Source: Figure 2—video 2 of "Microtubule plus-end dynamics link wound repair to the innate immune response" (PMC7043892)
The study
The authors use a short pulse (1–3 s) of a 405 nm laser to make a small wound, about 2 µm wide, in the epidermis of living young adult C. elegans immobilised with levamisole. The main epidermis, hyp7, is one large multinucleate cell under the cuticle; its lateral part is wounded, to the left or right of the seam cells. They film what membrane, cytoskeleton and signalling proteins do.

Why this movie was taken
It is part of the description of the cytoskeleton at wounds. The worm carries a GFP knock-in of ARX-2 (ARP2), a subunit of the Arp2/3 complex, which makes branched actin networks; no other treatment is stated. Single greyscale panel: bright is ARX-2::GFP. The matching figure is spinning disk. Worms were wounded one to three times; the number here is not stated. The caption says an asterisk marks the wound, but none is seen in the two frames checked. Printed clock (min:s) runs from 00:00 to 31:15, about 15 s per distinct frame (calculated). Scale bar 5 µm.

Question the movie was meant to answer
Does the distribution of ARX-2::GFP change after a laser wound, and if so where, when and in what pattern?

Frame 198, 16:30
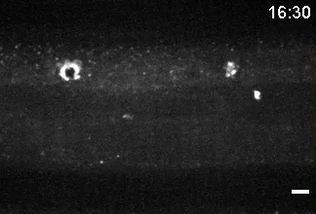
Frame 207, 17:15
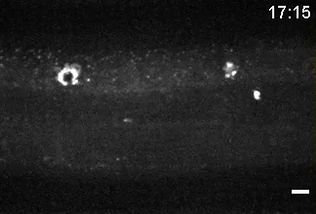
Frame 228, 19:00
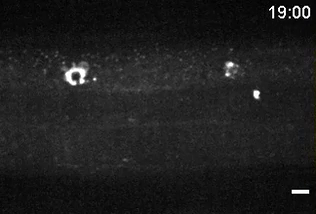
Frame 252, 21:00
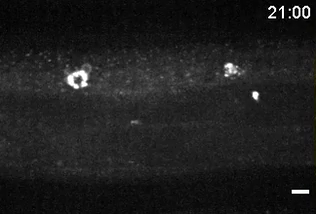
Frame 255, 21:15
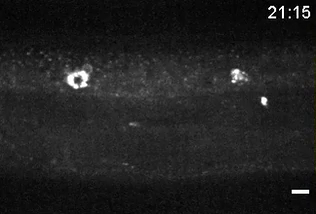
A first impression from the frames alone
A hollow ARX-2-outlined body about 3 µm across stays docked to the wound rim for about 15 min. Seen: a lobe appears at 15:45, reads as a loop by 19:00, moves with the rim during body bends, survives two later focal resets and is a thin ring with a dim centre at 28:15. Its wall is much weaker and thinner than the rim. Inference: persistence, co-movement and a thin shell fit a coated bleb, a macropinosome-like compartment, or a fold of excess membrane, perhaps where damaged membrane is collected. ARX-2 excluded from a swollen organelle or a displaced nucleus, with signal only around it, would look similar. The background mentions only wound-site redistribution.

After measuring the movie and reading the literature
Hollow Arp2/3-outlined bodies form around healing wounds
In one living worm, about 15 minutes after laser wounding, a round hollow body roughly 2–4 micrometres wide and thinly outlined by the actin-branching protein ARX-2 grew on the outside of a healing wound's bright ring and stayed until filming ended about 16 minutes later, with less distinct ones forming later.

What the body is cannot be settled here: no image combines ARX-2 with a membrane, nuclear or outside marker, and there is no z-stack. That something hollow is there can be.

After a laser wound in the worm epidermis, ARX-2, an Arp2/3 subunit, builds a bright ring round the hole. In this one worm, the area just outside one ring begins to brighten about 14:45 and stays bright to the end, while the mirrored area does not. By eye the lobe becomes a loop at 18–19 min. Under a strict test (score above all 24 off-wound controls, plausible position and size) it is a loop in 35 of 37 frames from about 20:15 to 29:15, but in only 3 of 10 just before and 5 of 8 at the end. So the lobe lasts 16 min; a clear loop, about 9. It is 2.4 µm wall to wall, 3.6 µm at the outer half-maximum, and moves with the wound. The same score also fires on bare rim at some other angles, so it is not proof alone; constancy at one angle and the averaged pictures are.

Later loops appear on the left (8 of 8 last frames) and lower right (6 of 8) of the same wound. The second wound shows a lobe by eye only.

A wall brighter than cytoplasm means ARX-2 gathers there rather than merely being excluded. The paper offers two relatives. PIP2 and CAAX markers outline round bodies pressed against wounds, called recruited vesicles. Actin surrounds a side hole in Fig. 2D, its movie, and the GFP::moesin wound at 20 min. I favour Arp2/3 lining membrane compartments at the wound edge, at about even odds. Against it, membrane markers are recruited in about a minute, far earlier than the lobe, and their bodies look smaller. A secondary actin ring round a satellite hole is the strongest rival; a macropinosome, bleb or nucleus remain open.

The paper pictures the lobe in Fig. 2B at 25:00 without comment in the passages read, and its timelines do not plot ARX-2. Elsewhere, actin-driven macropinocytosis follows injury in MCF7 cells and Arp2/3 coats fly secretory granules. This is probably a new case of a known kind, worth one two-colour z-stack, and no more is claimed for wounds in general.

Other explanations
1. Secondary actin ring round a satellite hole or damage spot, about 20%. For: GFP::moesin at 20 min shows a second hole inside the actin mass; in fig2-video5 a satellite hole acquires EB1 and actin and closes. Against: no distinct dark spot precedes the loop in aligned averages, and it grows out of the rim as a filled lobe rather than shrinking.
2. Macropinosome formed on the spot, about 12%. For: late onset, micrometre size, Arp2/3; injury-triggered macropinocytosis at about 8–10 min in MCF7 cells. Against: no cup or closure seen, stays docked without clear shrinkage; no outside dye.
3. Nucleus or other organelle, excluding ARX-2 or carrying a shell, about 8%. For: would also look hollow. Against: wall 97 versus cytoplasm 52, so exclusion alone fails; no inward-moving dark body seen; no nuclear marker.
4. Outward bleb, about 5%; cannot be separated from an internal vesicle without depth.
5. Artefact or unconnected patches that project as a loop, about 5%. For: the score also fires on bare rim. Against: fixed angle in 35 of 37 frames, through focus resets; mirrored area flat.

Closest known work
NEAREST: PMC7043892 (source; passages and figures opened). Same: this very wound, its lobe pictured, actin surrounding side holes, hollow membrane bodies round wounds. Left as new: that a late, persistent ARX-2 shell forms beside the ring, with its timing, size and number.
PMC8509258 (review, passages opened): LC3-associated macropinocytosis in injured MCF7 cells, about 8–10 min, actin-driven; differs in cell type and in shrinkage. Primary paper not opened.
PMC4686765 (passages opened): Arp3 on 3–8 µm fly secretory granules fused with the apical membrane; same kind of shell, no wound.
PMC13762749 (passages opened): persistent ESCRT-III assembly and vesicle recruitment at C. elegans epidermal wounds; no Arp2/3 shells in passages read.
PMC7855202 (review, passages opened): Arp2/3-dependent worm actin ring and vesicle patching; no such bodies in passages read.
PMC6636100, PMC10036328: search results only, not opened.

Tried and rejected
Loop for the full 15 min: narrowed; the lobe lasts, the loop passes the test mainly in frames 243–352. Fit score alone as proof: rejected, bare rim also scores above 9 in some directions. Fits before frame 213: 0 of 16 plausible, discarded. Halo: one-sided. Satellite wound present beforehand: nothing distinct. RAB-5 donuts: too small. Single body: later loops at two other angles. Rim-to-wall ratio: rim saturated.

